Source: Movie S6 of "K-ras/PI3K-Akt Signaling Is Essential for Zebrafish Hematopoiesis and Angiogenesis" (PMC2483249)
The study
The authors inject zebrafish embryos at the 1- to 4-cell stage with antisense morpholinos that block translation of k-ras mRNA, then examine blood and blood vessel formation. They also test which pathways downstream of K-ras are involved.

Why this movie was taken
It is part of the live observation of blood circulation, and is paired with a movie of the same region in a wild-type embryo (Movie S5). It shows one live embryo injected with k-ras morpholino (k-ras-MO; the caption does not say which of the two morpholinos) at 2 days post fertilization. The region filmed contains the caudal artery and caudal vein; neither vessel is labelled in the frames. Single panel, greyscale-looking light microscopy view; no stain or fluorescent marker is mentioned. Frame interval, playback speed and scale are not given, and there is no printed clock or scale bar. About 264 of the 396 frames are distinct, so some are repeats.

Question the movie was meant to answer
What does the circulation of red blood cells in the caudal artery and caudal vein look like in a k-ras-MO injected embryo?

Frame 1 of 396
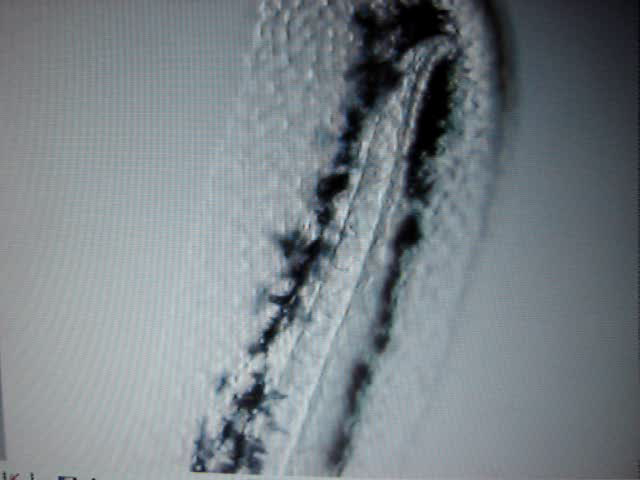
This is the tail of a living 2-day zebrafish embryo, where the caudal artery normally carries blood tailward beneath the notochord, then turns into the caudal vein, which returns it toward the heart. Red cells at this age are primitive erythrocytes, made mainly in the intermediate cell mass, and in wild-type embryos they stream through this loop with each heartbeat. K-ras is a small GTPase that relays growth-factor receptor signals into pathways such as Raf–MEK–ERK and PI3K–Akt. The morpholino blocks its translation, so the movie asks whether blood still circulates when K-ras is reduced. Missing flow could reflect too few erythrocytes, vessels that lack an open lumen or connection, or a weak heart.

The tail has formed its basic tissues: melanophores have made pigment and line both edges of the axis, branched along one edge and more compact along the other, with pale fin fold outside them. The long parallel borders between them are probably notochord or neighbouring axial tissue, and vessel walls cannot be identified with confidence. The axis bends near one end, by growth or by positioning. No column of red cells stands out, but unstained cells are hard to see when still or blurred, so one frame cannot establish whether blood is flowing.

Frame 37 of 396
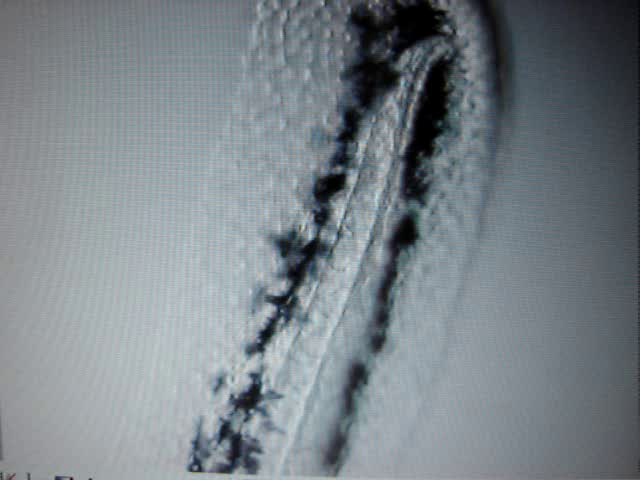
The tail is perfused: single red cells travel along two parallel files on the side with the branched melanophores. One file lies against the notochord and its cells advance toward the tail tip, so it is the caudal artery. Between frames 14 and 25 one dark, elongated cell runs along it from midway up the tail almost to the bend. The file farther out, among the melanophores, carries cells back toward the trunk and is the caudal vein. That makes the branched side ventral and the compact row dorsal.

The cells are sparse. About two or three are visible in the artery at a time, and about one in the vein, with empty lumen between them, so they pass as individuals and not as a column. They are faint beside the pigment and easily missed in a still frame. An open, connected artery and vein and a pumping heart are therefore present in this morphant, and the thin traffic points toward too few circulating erythrocytes. The whole tail also shifts slightly with the caption of the monitor it was filmed from, so that shift is camera drift.

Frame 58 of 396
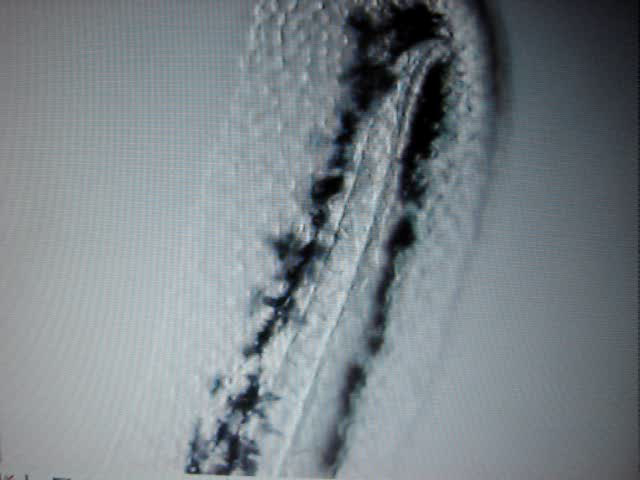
The artery keeps delivering separate red cells toward the tail tip. One can be followed from beyond mid-tail to just short of the bend over about 20 frames from frame 35, and another enters from the trunk side around frame 46. In the vein a cell moves the opposite way, reaching the trunk end of the file near frame 44. Artery and vein are therefore joined into a working loop, and its turn lies just short of the bend.

The flow has a direction in each vessel. I see no group of cells rocking back and forth, which would be expected if a beating heart were pushing against a blocked column. A closed vessel is a poor explanation for the low traffic here, because cells get all the way to the end of the artery and return. A shortage of erythrocytes fits better, though a weak heart could still contribute. Between passing cells the lumen looks empty, and probably holds plasma, which gives almost no contrast.

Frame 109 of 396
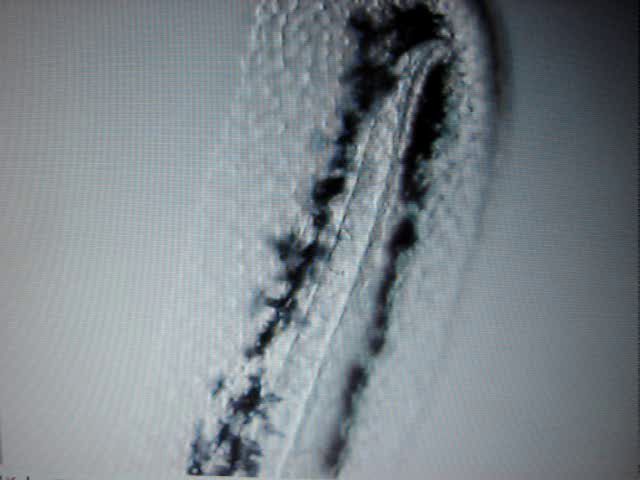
Red-cell traffic is somewhat denser over this stretch: about four cells are visible in the artery at a time, up to seven, and about two in the vein. Cells follow one another tailward along the notochord, while others return through the outer file. The same vessel can thus look nearly empty at one moment and hold a short train at another, as expected when few cells are distributed at random in the blood.

The traffic also has a rhythm. Cells stand out most clearly near frames 68, 86 and 101, about 16 or 17 frames apart, probably because they slow and sharpen once per heartbeat. In a companion movie of a k-ras morphant, the heart beats about once every 17 frames. The monitor image renews only about every five frames, so cells appear to hop and the exact speed within a beat is lost.

The specks between the axial borders keep their places and are fixed tissue. Pump, artery and vein are therefore all working to some degree, and sparse cells remain the main abnormality.

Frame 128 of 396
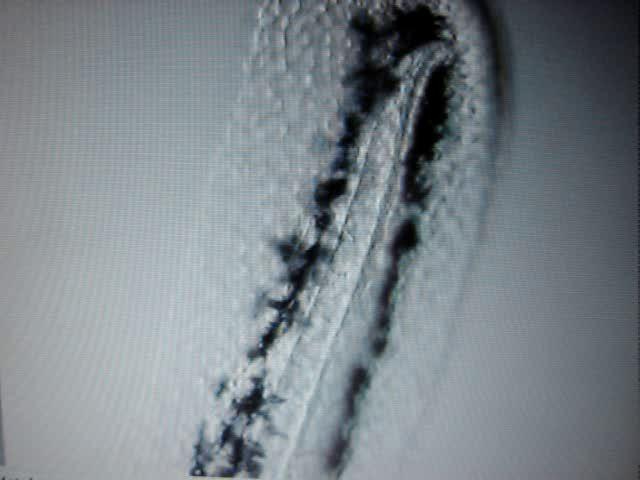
Red cells continue around the tail loop. In the artery a cell first visible at frame 103 advances from mid-tail to near the bend by frame 121, and in the vein one returns trunkward between frames 101 and 112. About four cells are visible in the artery at a time and about one in the vein. Another pulse, when cells stand out together, comes near frame 118, in step with the earlier rhythm.

No cluster builds up where the artery turns into the vein, and no cell spills into the fin fold. Cells that reach the end of the artery evidently pass on, so I see neither a blockage nor a leaking wall. Vessel assembly is therefore good enough here to carry blood both ways without visible loss. That shifts the likely effect of reduced K-ras toward the number of cells supplied, although vessel calibre and finer branches cannot be judged in this view.

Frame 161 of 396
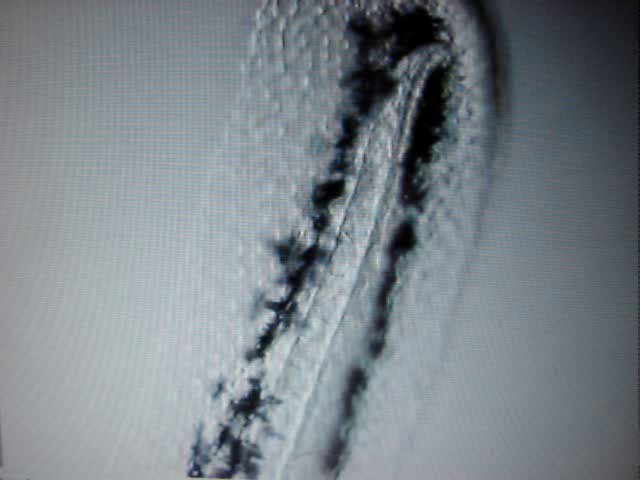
Blood still circulates, but fewer cells are visible: about two at a time in the artery and often none in the vein. Two can be followed tailward, one from about frame 131 and another from about frame 142, each covering much of the artery beyond mid-tail. One returns trunkward in the vein between frames 127 and 136. The flow itself continues, so the thinner traffic probably reflects chance spacing of scarce cells and not a pause in pumping.

The wild-type partner movie shows what is missing. There, the artery and vein carry a dense, nearly continuous stream along almost their whole length, which turns back short of the tail tip and also feeds vessels crossing the tail between muscle segments. In this morphant only isolated cells cross any one point. Magnification differs between the two movies, so I compare density and not speed. The contrast is strong enough to say that the red-cell supply to this tail is much reduced, without telling whether fewer were made or more were lost.

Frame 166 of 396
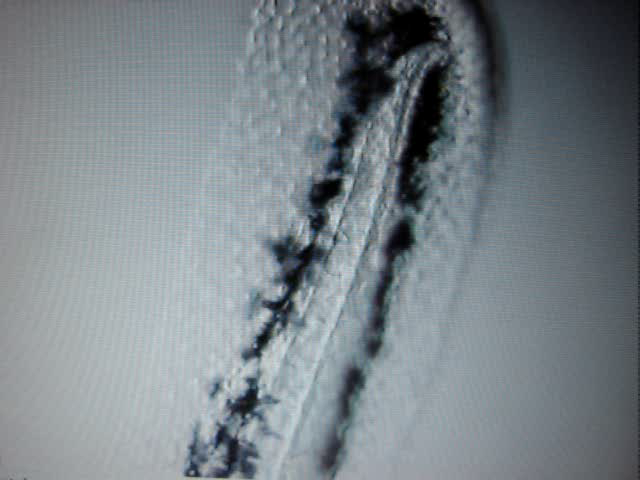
Even this short interval catches red cells in motion. Several lie in the artery at frame 161, including one well beyond mid-tail. By frame 166 that pattern has gone and cells stand at new places along the artery and the outer, venous side. The monitor image renewed about once in between, so each cell seems to jump. Over the movie so far, arterial cells typically move tailward by roughly one notochord width per renewal, and venous cells move trunkward by a similar distance.

The thin curved lines crossing the axial band hold still. They are probably borders between large vacuolated notochord cells, and no moving cell appears inside the band. This separates the notochord from the artery running along its ventral edge. The tissue is otherwise unchanged, and the small shared displacement is camera drift.

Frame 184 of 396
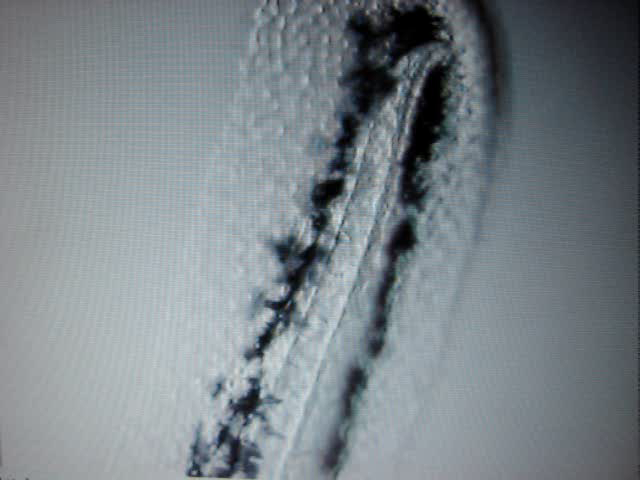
Red cells keep passing in both directions. In the artery one moves tailward between frames 167 and 178, following two others that advanced in the trunkward half, and cells stand out together again near frames 170 and 187. About three are visible in the artery at once and about one in the vein.

The tail does not twitch or flex, although zebrafish at 2 days can normally swim when touched. The embryo may be resting, or it may have been anaesthetized for filming, which the caption does not say. Too much anaesthetic can slow the heart, but it would not by itself explain widely spaced cells in a vessel that is still flowing.

Low cell number and slow flow are separable: slow flow with normal blood would still show a packed column. Here the column itself is missing, so the evidence favours low red-cell content over weak pumping alone.

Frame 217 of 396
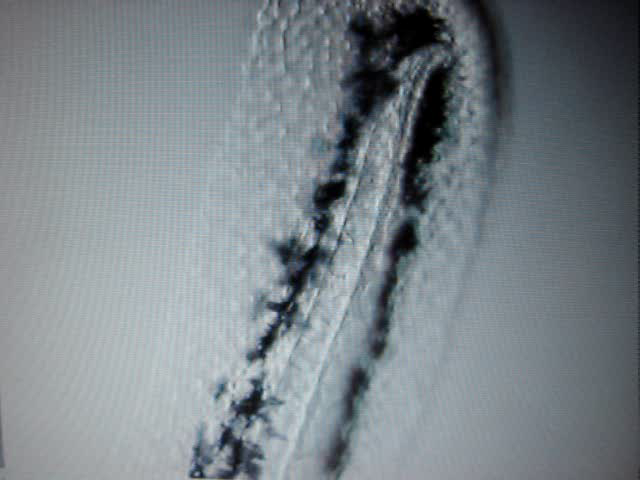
The artery becomes nearly empty for parts of this stretch, with on average about one visible cell at a time, the sparsest traffic so far. One cell still advances tailward toward the bend between frames 182 and 191. In the vein another returns trunkward between about frames 202 and 212. Circulation is therefore thin but not stopped, and such gaps are expected when very few cells share the whole blood volume.

Sparse red cells need not mean a failing pump. In gata1 morphants, where red-cell content was lowered experimentally, heart rate and estimated flow in the caudal artery were maintained (PMC10721208). This embryo resembles that state in having moving but scarce cells. Flow of the plasma between cells cannot be seen here, however.

Near the bend the fin fold resolves into a pebbled sheet, probably epidermal cell outlines, and it holds steady. The moving cells are confined to the two ventral files beside the notochord.

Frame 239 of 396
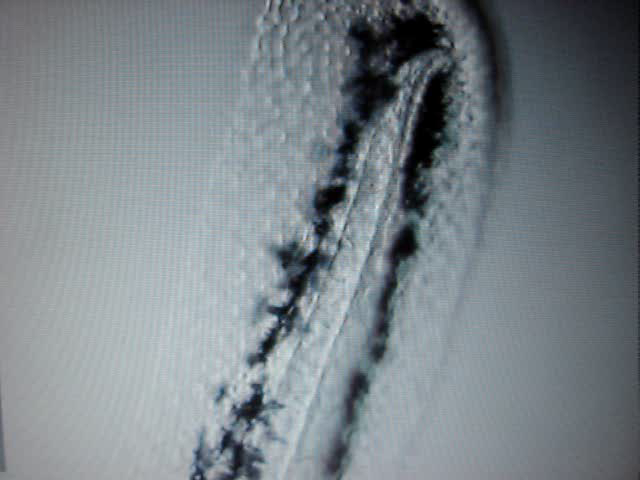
Cells return to the artery after the sparse spell: about four are visible at a time, some advancing from the trunk end from about frame 212 onward. The vein shows almost none over the same stretch. That imbalance is probably a matter of chance, together with pigment: the returning file runs among the branched melanophores, which hide many cells, while the artery runs along the clearer edge of the notochord. It does not show cells being trapped, because none pile up at the turn.

The melanophores add developmental context. They arise from neural crest cells that migrate into the tail, and here they have reached both edges of the axis and made dense pigment. With a formed notochord, fin fold and perfused artery and vein, this argues against a wholesale failure of tail development. It fits a more selective loss of circulating erythrocytes, although partial knockdown or maternal K-ras protein could also have spared these tissues.

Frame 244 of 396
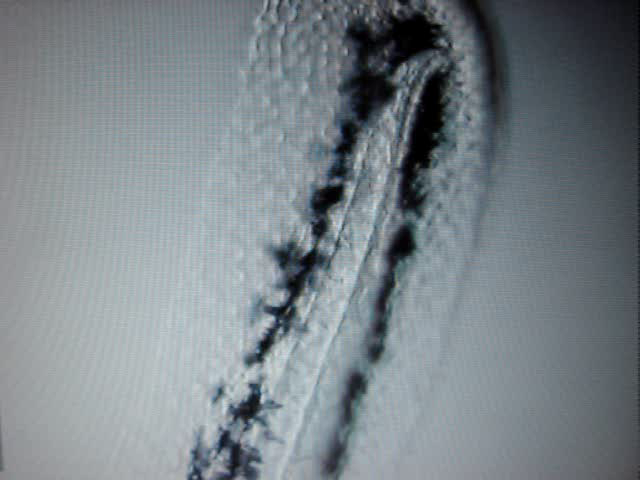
Red cells are moving through the artery in this very short stretch. Several stand along the notochord at frame 239, and by frames 242 to 244 the picture has renewed and different positions are occupied, while one cell continues a longer tailward passage toward the bend. About four are visible at once, and about one in the vein.

Two fine parallel lines near the bend run on the other, dorsal side of the notochord, next to the compact melanophore row. No cell enters the gap between them. Because the artery and vein carry their cells along the ventral edge, these lines are probably the notochord sheath or the edge of the neural tube and not an unperfused main vessel. Their stillness is therefore normal and says nothing about K-ras.

The flowing ventral loop shows that the main caudal vessels are open and connected.

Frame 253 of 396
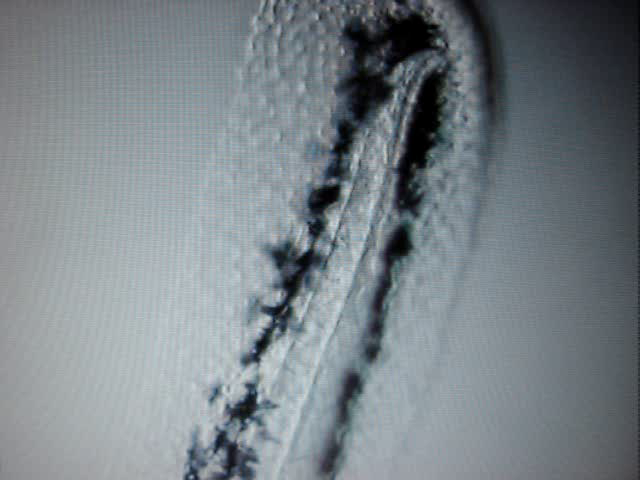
The artery carries a clear set of cells near frame 248, several spaced along the notochord with empty stretches between them, and by frame 251 the pattern has been replaced by a new one. The cell that entered this stretch in mid-passage arrives near the bend by frame 253. One to two cells are visible at a time in the vein.

Toward the trunk, the moving cells on the outer side are spread over more than one track between the melanophore branches. This probably is the caudal vein plexus, the mesh of channels that makes up the early venous return in zebrafish tails, and at least part of it is perfused here. Pigment must still hide some of this traffic, so venous counts are minimum values. In the artery, where the view is clearer, the wide spacing is more trustworthy and points to few circulating erythrocytes.

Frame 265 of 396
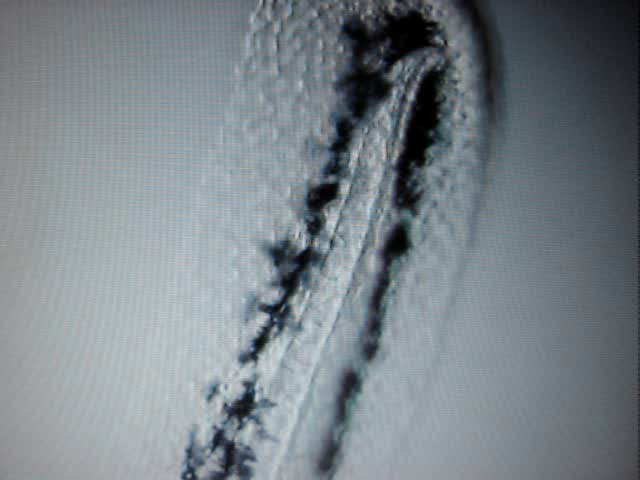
Traffic thins again: about two cells are visible in the artery at a time and about one in the vein. One cell advances tailward toward the bend up to about frame 259, and at frame 265 cells stand in both files at mid-tail. The loop is still open and flowing, so the brief thinning is within the variation expected for scarce cells.

This narrows the useful tests. The movie already shows open main vessels and movement with a direction, so dye injection is less needed for these two trunks. Haemoglobin staining and gata1 expression would show whether fewer erythrocytes were made. A cell-death stain would show whether they were lost after forming, and cell counts in trunk and yolk would show whether they were held elsewhere. The notochord borders look slightly crisper at the end, probably from focus or image quality.

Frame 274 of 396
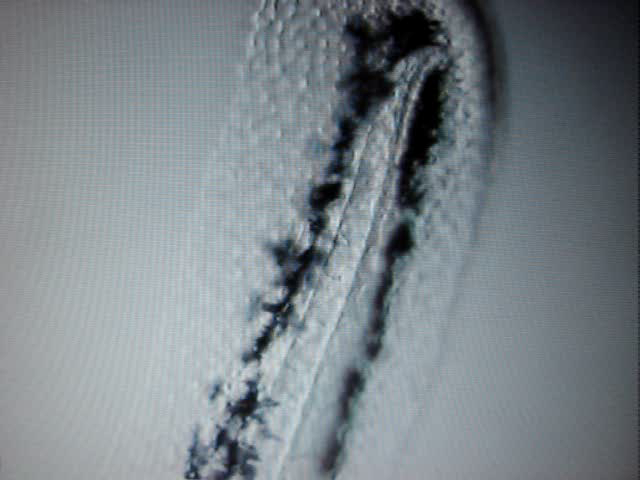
Red cells pass through both files at mid-tail: near frames 268 and 269 several stand side by side in the artery and the outer, venous tracks, and by frames 272 to 274 the set has been replaced. About three are visible in the artery at once. The crowding near frame 266 to 268 again falls on the beat rhythm.

The loop turns back just short of the bend, and no cell is seen beyond it. That is normal in kind: the wild-type partner also shows its stream turning back well short of the tail tip, with the last part of the tail and the fin fold free of moving cells. The quiet tip is therefore not a sign of lost flow. The difference from wild type lies in how few cells come round the loop. The epidermal pattern in the fin fold becomes a little clearer, probably from focus.

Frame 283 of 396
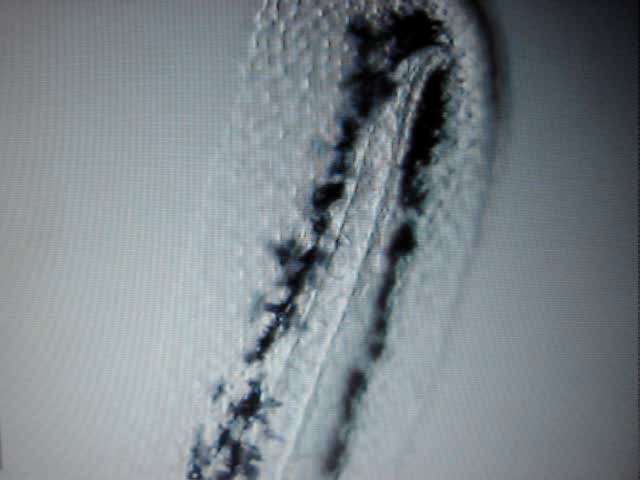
The artery carries about three visible cells at a time, and the vein shows few. From about frame 280 a cell beyond mid-tail moves toward the bend, and at frame 283 cells lie close together in both files at mid-tail. Each file keeps its direction, tailward beside the notochord and trunkward outside it.

Over the movie so far, the returning cells move about as far per renewal of the picture as the arterial ones. I see no sign that the vein is sluggish or that cells stall in it. With the picture renewing only about every five frames, I cannot resolve how sharply the artery pulses compared with the vein. Matching motion in the two files supports a complete circuit, driven by the heart, in which the vessel path is intact and red cells are scarce.

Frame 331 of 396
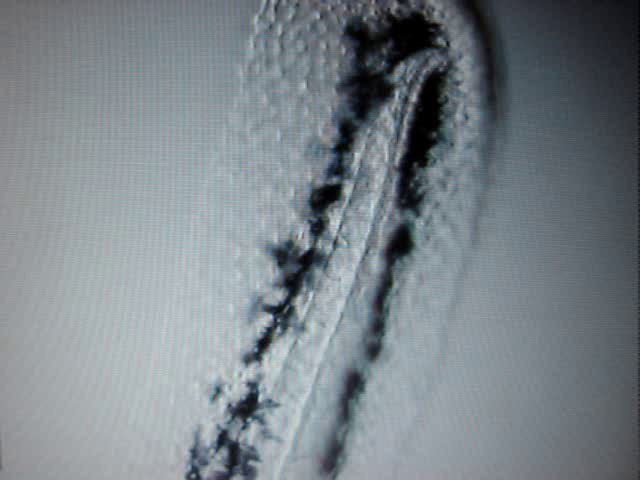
The tail circulation continues over several heartbeats. In the artery two cells can be followed tailward between frames 295 and 310, one of them across nearly half the visible vessel, while a venous cell moves trunkward between frames 299 and 310. On average about three cells are visible in the artery and one or two in the vein.

Cells stand out together near frames 284, 299 and 317, again about 16 frames apart. The match with the heart period in a companion k-ras morphant makes the heartbeat the likely driver. A heart that pumps and a loop that conducts leave red-cell number as the clearest deficit.

Real heart rate cannot be given, because the frame interval is unknown. A slower heart than in wild type also remains possible and would need timing of the heart in matched embryos.

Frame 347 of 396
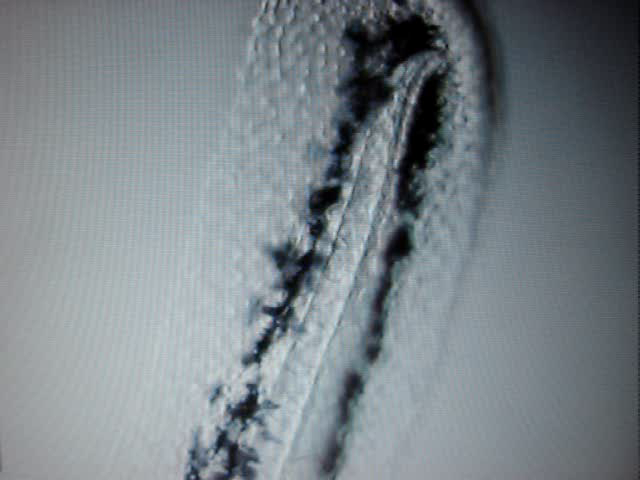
About three red cells at a time travel tailward in the artery, and about two return in the vein, which is relatively busy here. From about frame 341 a cell enters the artery from the trunk end. No group of stationary cells is recognizable along the loop.

In zebrafish with no heartbeat, erythrocytes can form and stay pooled where they arose, so a tail may lack moving cells although many were made. Here the heart and vessels do move blood, so cells that had entered the circulation would be swept round. The low count therefore fits few cells entering the circulation, from reduced production, early loss or retention elsewhere. This view lies close to the tail tip and cannot show a pool farther toward the trunk.

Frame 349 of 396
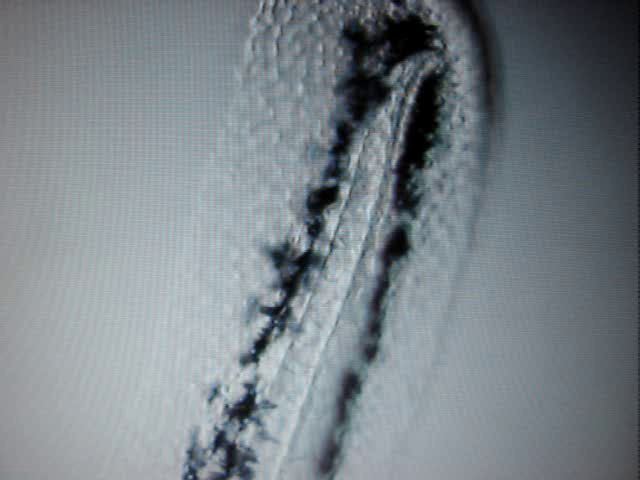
The picture renews once between these two nearly adjacent frames, and the red cells change place with it. At frame 347 dark cells are visible mainly at the trunk end of the artery. At frame 349 a set of cells stands farther along it, with another in the outer, venous file. One step cannot prove which cell went where, but the change is confined to the two vessel files.

Melanophores, notochord borders and the paired lines shift together, so the tissue is only drifting with the camera, whereas the cells move relative to it. About three are visible in the artery at once. Even two frames are thus enough to show that this tail is perfused, with widely separated cells.

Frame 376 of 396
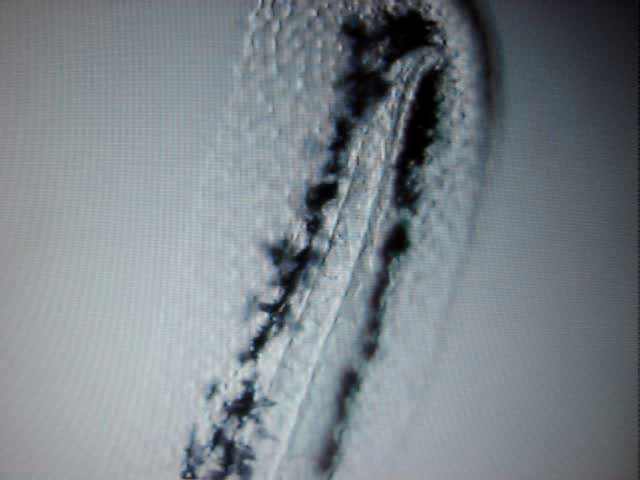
Red cells keep circulating, with between three and four visible in the artery and about one in the vein. The cell that entered at the trunk end can probably be followed in steps along about two-thirds of the artery by frame 365, although some steps pass close to neighbouring cells. Cells stand out together near frames 350 and 367, in keeping with the rhythm so far.

The finding in this one embryo is a reduction and not a loss of circulating erythrocytes, and it is not by itself specific to K-ras. Morpholinos can have off-target effects, including p53-driven cell death, and ribosomal-protein loss shows that p53 can drive anaemia in zebrafish (PMC6893189). A matching phenotype from the second morpholino, and rescue with k-ras mRNA that the morpholino cannot bind, would link the scarcity to reduced K-ras more firmly.

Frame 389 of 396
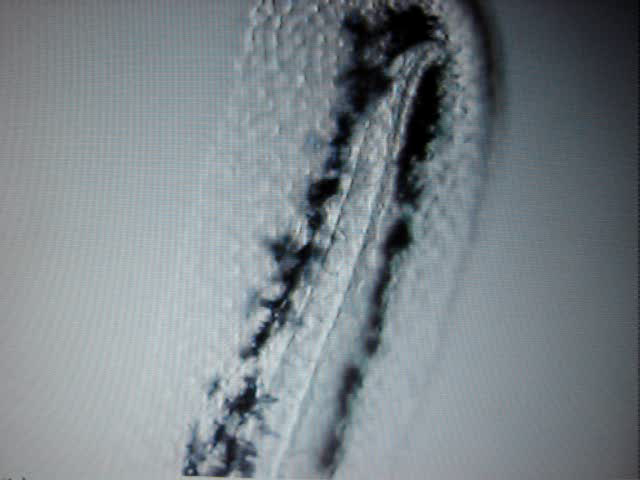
Sparse circulation persists. Near frames 379 to 382 several cells stand along the artery and outer file at mid-tail, and by frames 383 to 386 they have been replaced by others. About two are visible in the artery at a time and one or two in the vein. Every third frame is a repeat and the monitor picture renews only about every five frames, so the independent views are fewer than the frame count, but each renewal shows the cells in new places.

K-ras could act at several points before this stage. It could support blood progenitors or their maturation into erythrocytes, lowering the number of cells while leaving a conducting loop. It could also act in endothelial cells, where a mild defect might spare the main artery and vein but affect finer branches. Flow through both main vessels makes a failure of their assembly unlikely in this tail, while a subtler vessel effect remains open.

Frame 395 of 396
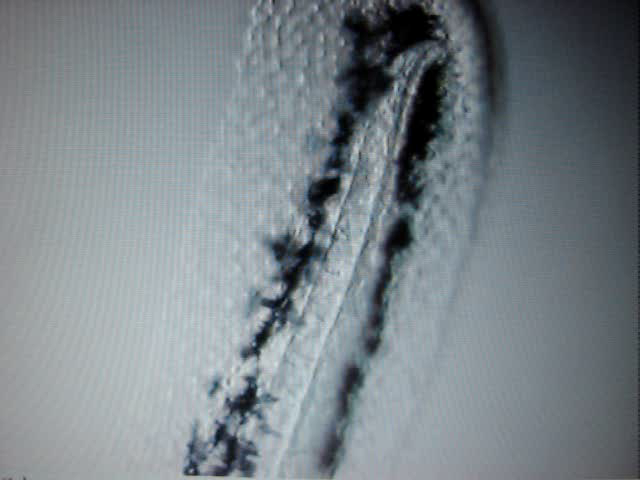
Red cells are still moving as the movie ends: at frames 394 and 395 a few stand beside the notochord, where others stood a few frames earlier. About two are visible in the artery at a time and about one in the vein, similar to the opening. The tail has therefore kept a low but steady circulation throughout, with no trend toward stopping or recovery.

Near the bend the faintest texture between the axial borders also varies, without moving in either direction, and this is probably recording noise. The red cells differ from it because they are compact, stay in the two ventral files, and step tailward in the artery and trunkward in the vein.

The answer for this k-ras morphant is a working artery-to-vein loop with few red cells in it. Whether K-ras loss reduced their production, survival or release remains open.

